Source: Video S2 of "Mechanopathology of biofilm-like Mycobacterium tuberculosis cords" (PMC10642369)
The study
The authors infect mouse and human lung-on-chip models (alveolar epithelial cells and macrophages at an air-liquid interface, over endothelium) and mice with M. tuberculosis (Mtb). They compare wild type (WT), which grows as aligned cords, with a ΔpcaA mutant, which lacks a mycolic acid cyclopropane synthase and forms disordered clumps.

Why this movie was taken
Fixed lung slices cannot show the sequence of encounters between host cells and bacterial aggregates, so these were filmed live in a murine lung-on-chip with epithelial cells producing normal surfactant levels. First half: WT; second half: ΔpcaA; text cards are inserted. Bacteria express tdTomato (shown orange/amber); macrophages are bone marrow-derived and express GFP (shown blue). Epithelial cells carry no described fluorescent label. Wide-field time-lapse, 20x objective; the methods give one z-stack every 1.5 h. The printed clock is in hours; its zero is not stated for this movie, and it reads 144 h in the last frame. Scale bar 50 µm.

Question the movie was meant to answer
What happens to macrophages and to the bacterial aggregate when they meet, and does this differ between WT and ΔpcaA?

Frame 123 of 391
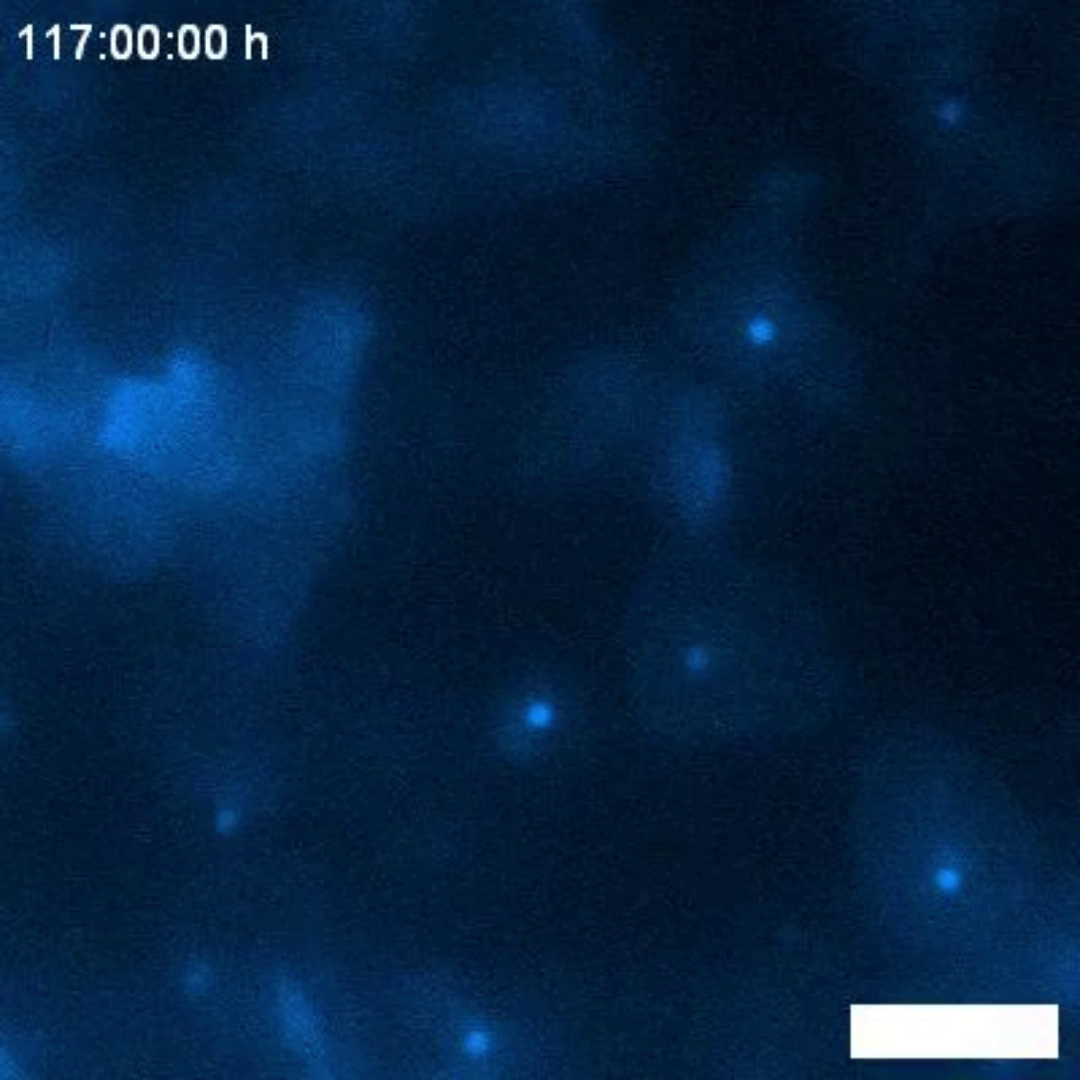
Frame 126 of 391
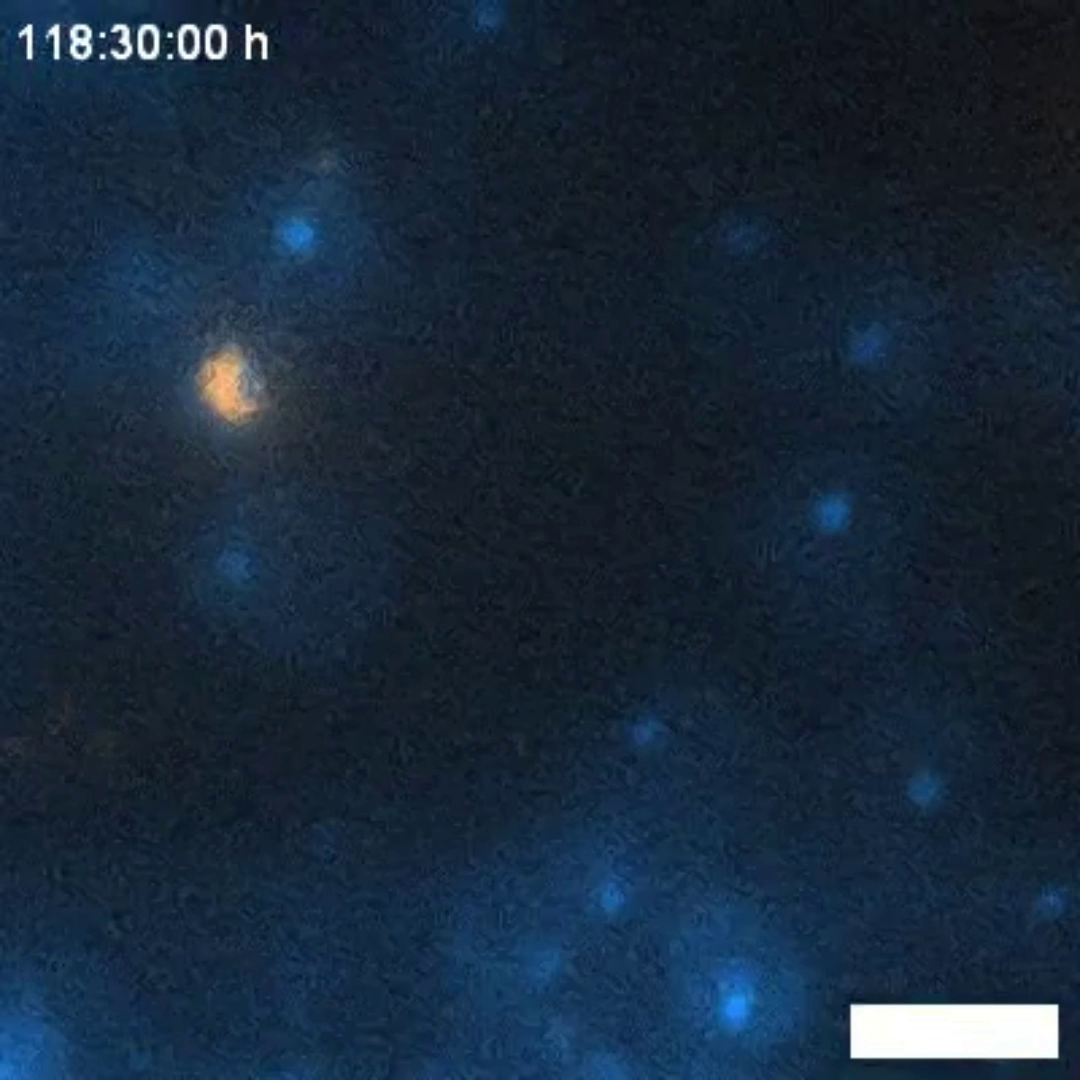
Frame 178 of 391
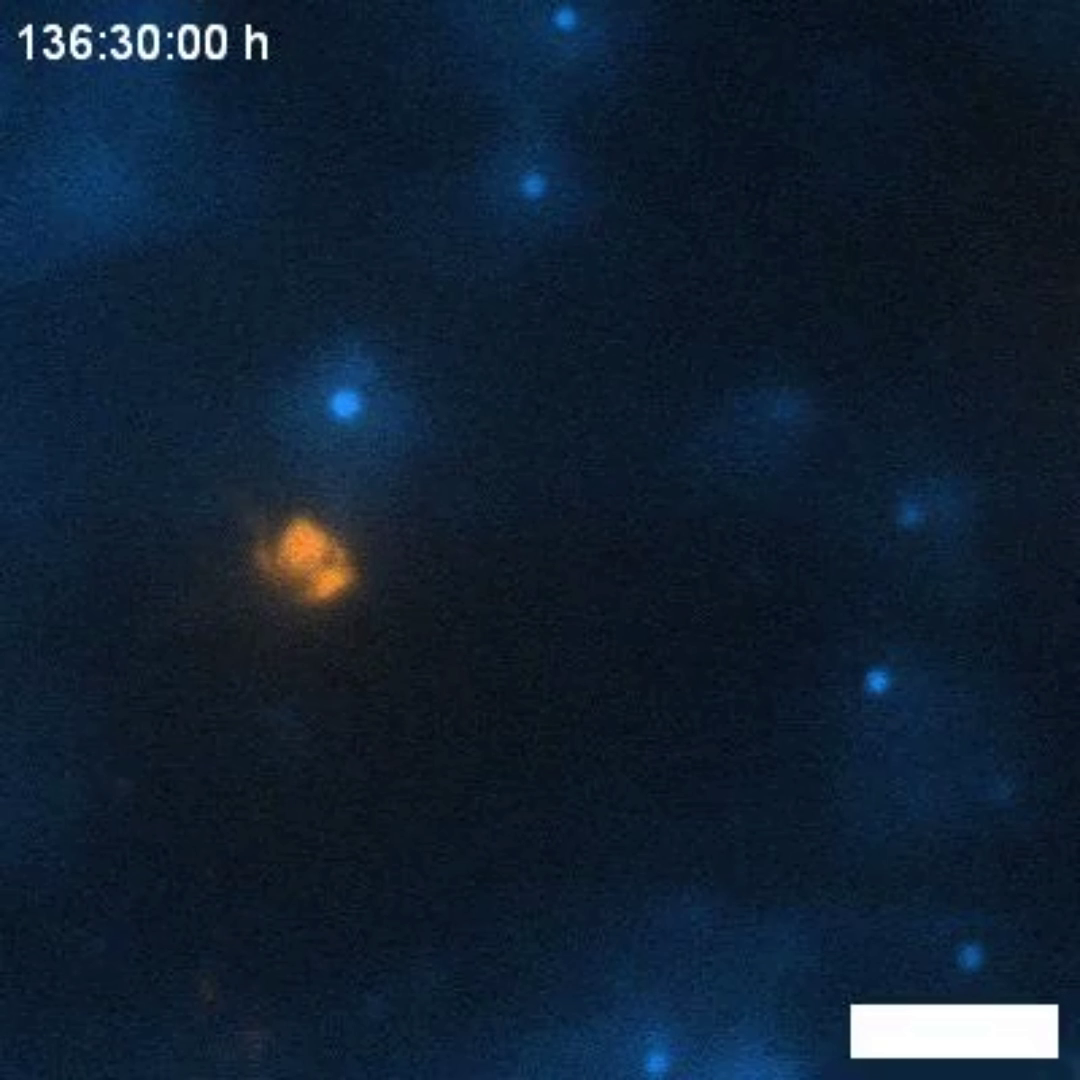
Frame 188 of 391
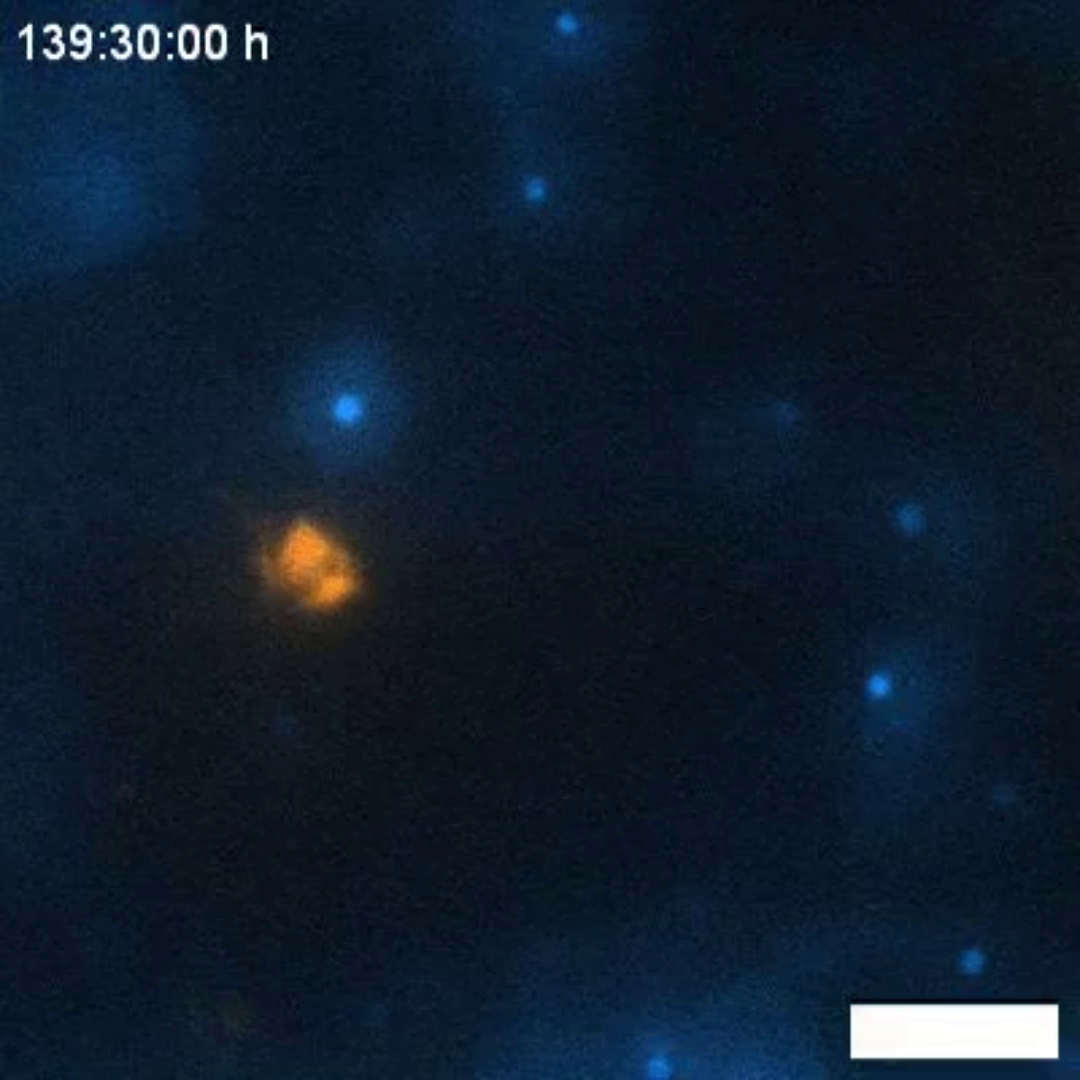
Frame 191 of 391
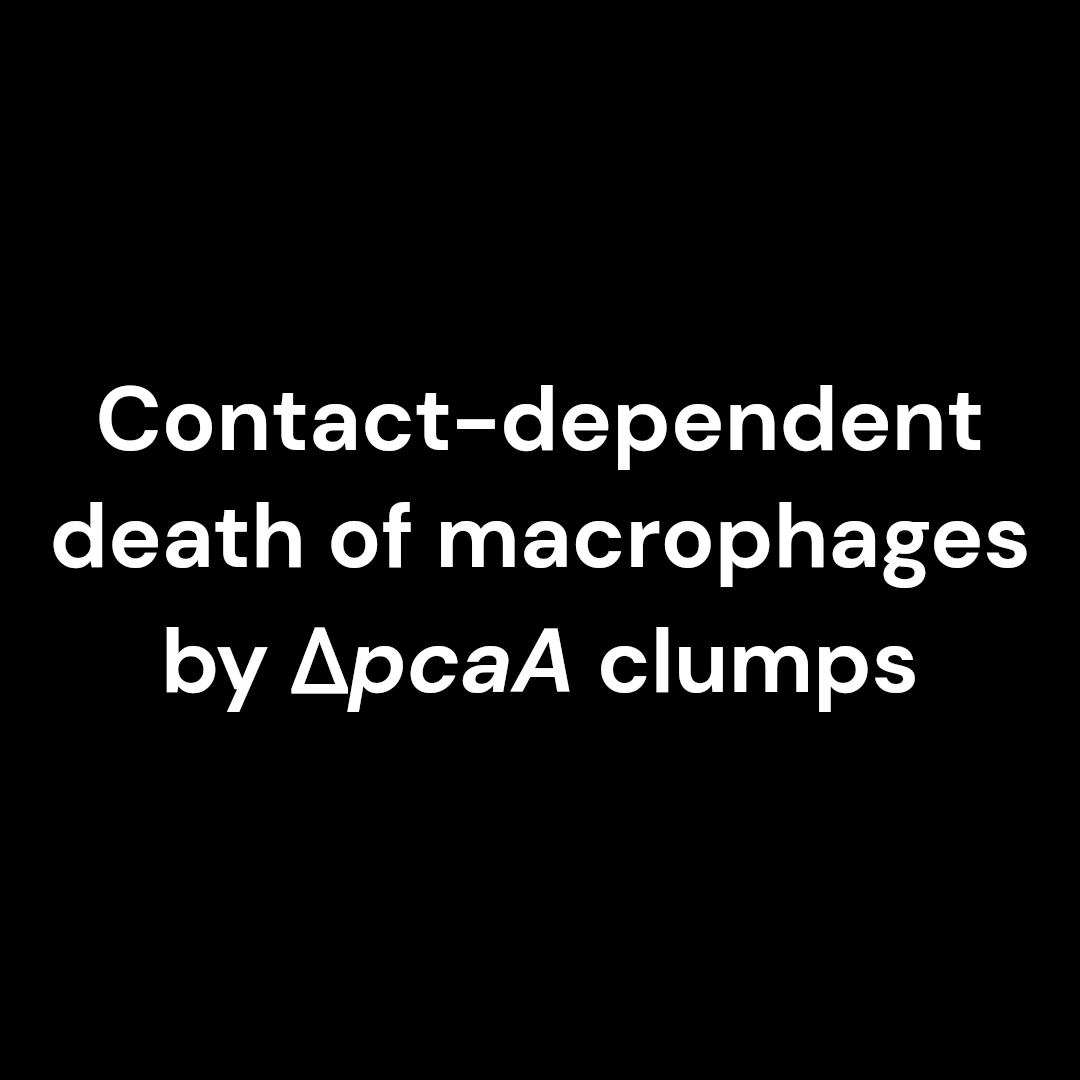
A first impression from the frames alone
The WT aggregate keeps the host's rounded outline and internal pocket through GFP loss, then opens into lobes. Seen: the bacteria form a crescent around a GFP-filled pocket, become a rounded body with GFP in an internal groove by 129 h, and keep that round outline with a dark groove at 132 h, when GFP is gone. They bulge by 133.5 h and are two-lobed by 136.5 h, with a gap that may correspond to the former pocket. Inference: a living host, perhaps its nucleus and cortex, may mould and confine the growing aggregate until rupture releases stored bending or packing stress. This fits the study's mechanical theme, but it is one cell viewed in projection.

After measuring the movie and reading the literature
TB clump keeps its in-cell shape after GFP loss
In the one event filmed, a clump of TB bacteria that had curled into a grooved ball where a macrophage's fluorescence lay kept that shape and groove when the fluorescence vanished; it did not split open, but 1.5 hours later it gained a loose fringe on one side, for reasons the movie cannot settle.

The evidence is one wild-type aggregate and one GFP-loss event. The tests that the mechanical reading needs (membrane, nucleus or death label, 3D, induced rupture, a second event) cannot be run on these files.

Between 105 and 120 h the bacteria form a crescent with GFP in its hollow; by 127.5-132 h they form a rounded body about 17 um across. GFP over the bacteria disappears between 130.5 and 132 h, and the bacterial pattern hardly changes: correlation 0.996, area 251 to 253 um2. That part of the first reading is right.

The claim that the aggregate then opens into lobes is not. Two lobes with a groove are already resolved at 129 h, with GFP present. Their peaks stay 9.7-10.2 um apart from 129 to 138 h, and reach 11.0 um only at 139.5 h. The final gap is the old groove. The largest rearrangement preceded GFP loss. Recoil predicts lobe separation on rupture, and none is measured; a small recoil hidden by 1.5 h sampling is possible.

At 133.5 h area does jump 15%, against at most 6.1% per step in the deltapcaA clump. The gain is a fringe, W +3.3, NW +1.7, N +1.4 um, with 0.4 um or less elsewhere. Blur does not reproduce it, and a 10% gain change leaves 9%. GFP from a neighbouring macrophage peaks to the north and northwest at that time, and a lower neighbour's signal collapses next; Fig. 3F marks these cells as interacting. Across the eight sectors, step and neighbour GFP agree (rho 0.81). But the same test fails in deltapcaA (rho -0.02, 256 sector-steps), single deltapcaA sectors jump up to 3.15 um, and earlier WT sectors next to bright neighbours gained no lasting fringe. Neighbour contact is therefore the leading cause at only about 0.35; failure of a remnant boundary, tilt, and growth or display effects remain.

Growth into a ring around a GFP core recurs in one of two macrophage segments of Video S1, and Fig. S1B already prints it. That segment ends GFP-positive, so shape after GFP loss is untested there. The paper also reports WT cords enveloping nuclei, but nothing here identifies the pocket as a nucleus.

Growth in dead macrophages that keep their form, and as clumps in dead cells, is published. What is left is small: one WT aggregate's groove survived host GFP loss. Fig. 3F times also appear, by eye, to run 1.5 h later than the movie clock.

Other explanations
Rivals for the fringe at 133.5 h (one event).
1. Release of confinement by a host remnant: about 0.25. For: area flat at 256, 252, 251, 253 um2 over three intervals, then +15%, then 3-5% per interval; it explains why earlier contacts left no fringe. Against: lobe spacing unchanged, one-sided, one interval late; area was equally flat or falling at 118.5-124.5 h while shape changed.
2. Rotation, tilt or local focus change: about 0.2. For: wide-field projection; a 17% area step at 126 to 127.5 h with GFP present. Against: distant dots in focus, axis turns about 4 degrees, extra blur does not reproduce the area.
3. Growth of dim bacteria past threshold, or display scaling: about 0.15. For: near-constant peak red; sector jumps up to 3.15 um in deltapcaA. Against: whole-area step about 2.5 times the largest deltapcaA step; a 10% gain change leaves +9%.
4. Recoil from stored bending or packing stress: about 0.05. It predicts lobe separation; none measured 129-138 h. A small recoil faster than 1.5 h that reverses, or motion along the optical axis, is not excluded.

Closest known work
Nearest opened: PMC10642369 (source, opened): same event imaged; nucleus-enveloping cords, ring in Fig. S1B, contact-dependent killing. Left as new: for one aggregate, the measured retention of groove and lobe spacing across GFP loss, and the one-sided fringe.
PMC5350509, Lerner 2017 (opened, passages): Mtb replicates in necrotic macrophages that retain cell morphology before bacteria escape. Same: host-shaped niche outlasts membrane integrity. Differs: PI marks death; no aggregate shape in the passages read.
PMC5319838, Mahamed 2017 (opened, passages): Mtb grows as a clump in dead macrophages; macrophages that internalise it die. Same: aggregate persists through death and new macrophages follow. Differs: no aggregate shape in the passages read.
PMC5524727 (abstract only, M. abscessus): released aggregates grow into cord-like structures. PMC7735758 (abstract only): the murine lung-on-chip.

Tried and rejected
Lobe opening on GFP loss: rejected, lobes predate it and spacing is constant. Neighbour contact as a general cause of bulging: not supported in deltapcaA; its probability was lowered from 0.55 (joint account) to 0.35. The sector part of a check was invalid because the largest red object found was the scale bar; it was rerun with a crop in a check, where sector radii before 129 h are off-centre and were not interpreted (including an apparent +4.0 um S step at 123 h). General defocus and added blur: do not reproduce the step. Pre-126 h orange-free times: not biology, channel missing from display. DeltapcaA serves only as a growth and contact control; no matched host GFP loss was found in it. Integrated intensity: not relied on.

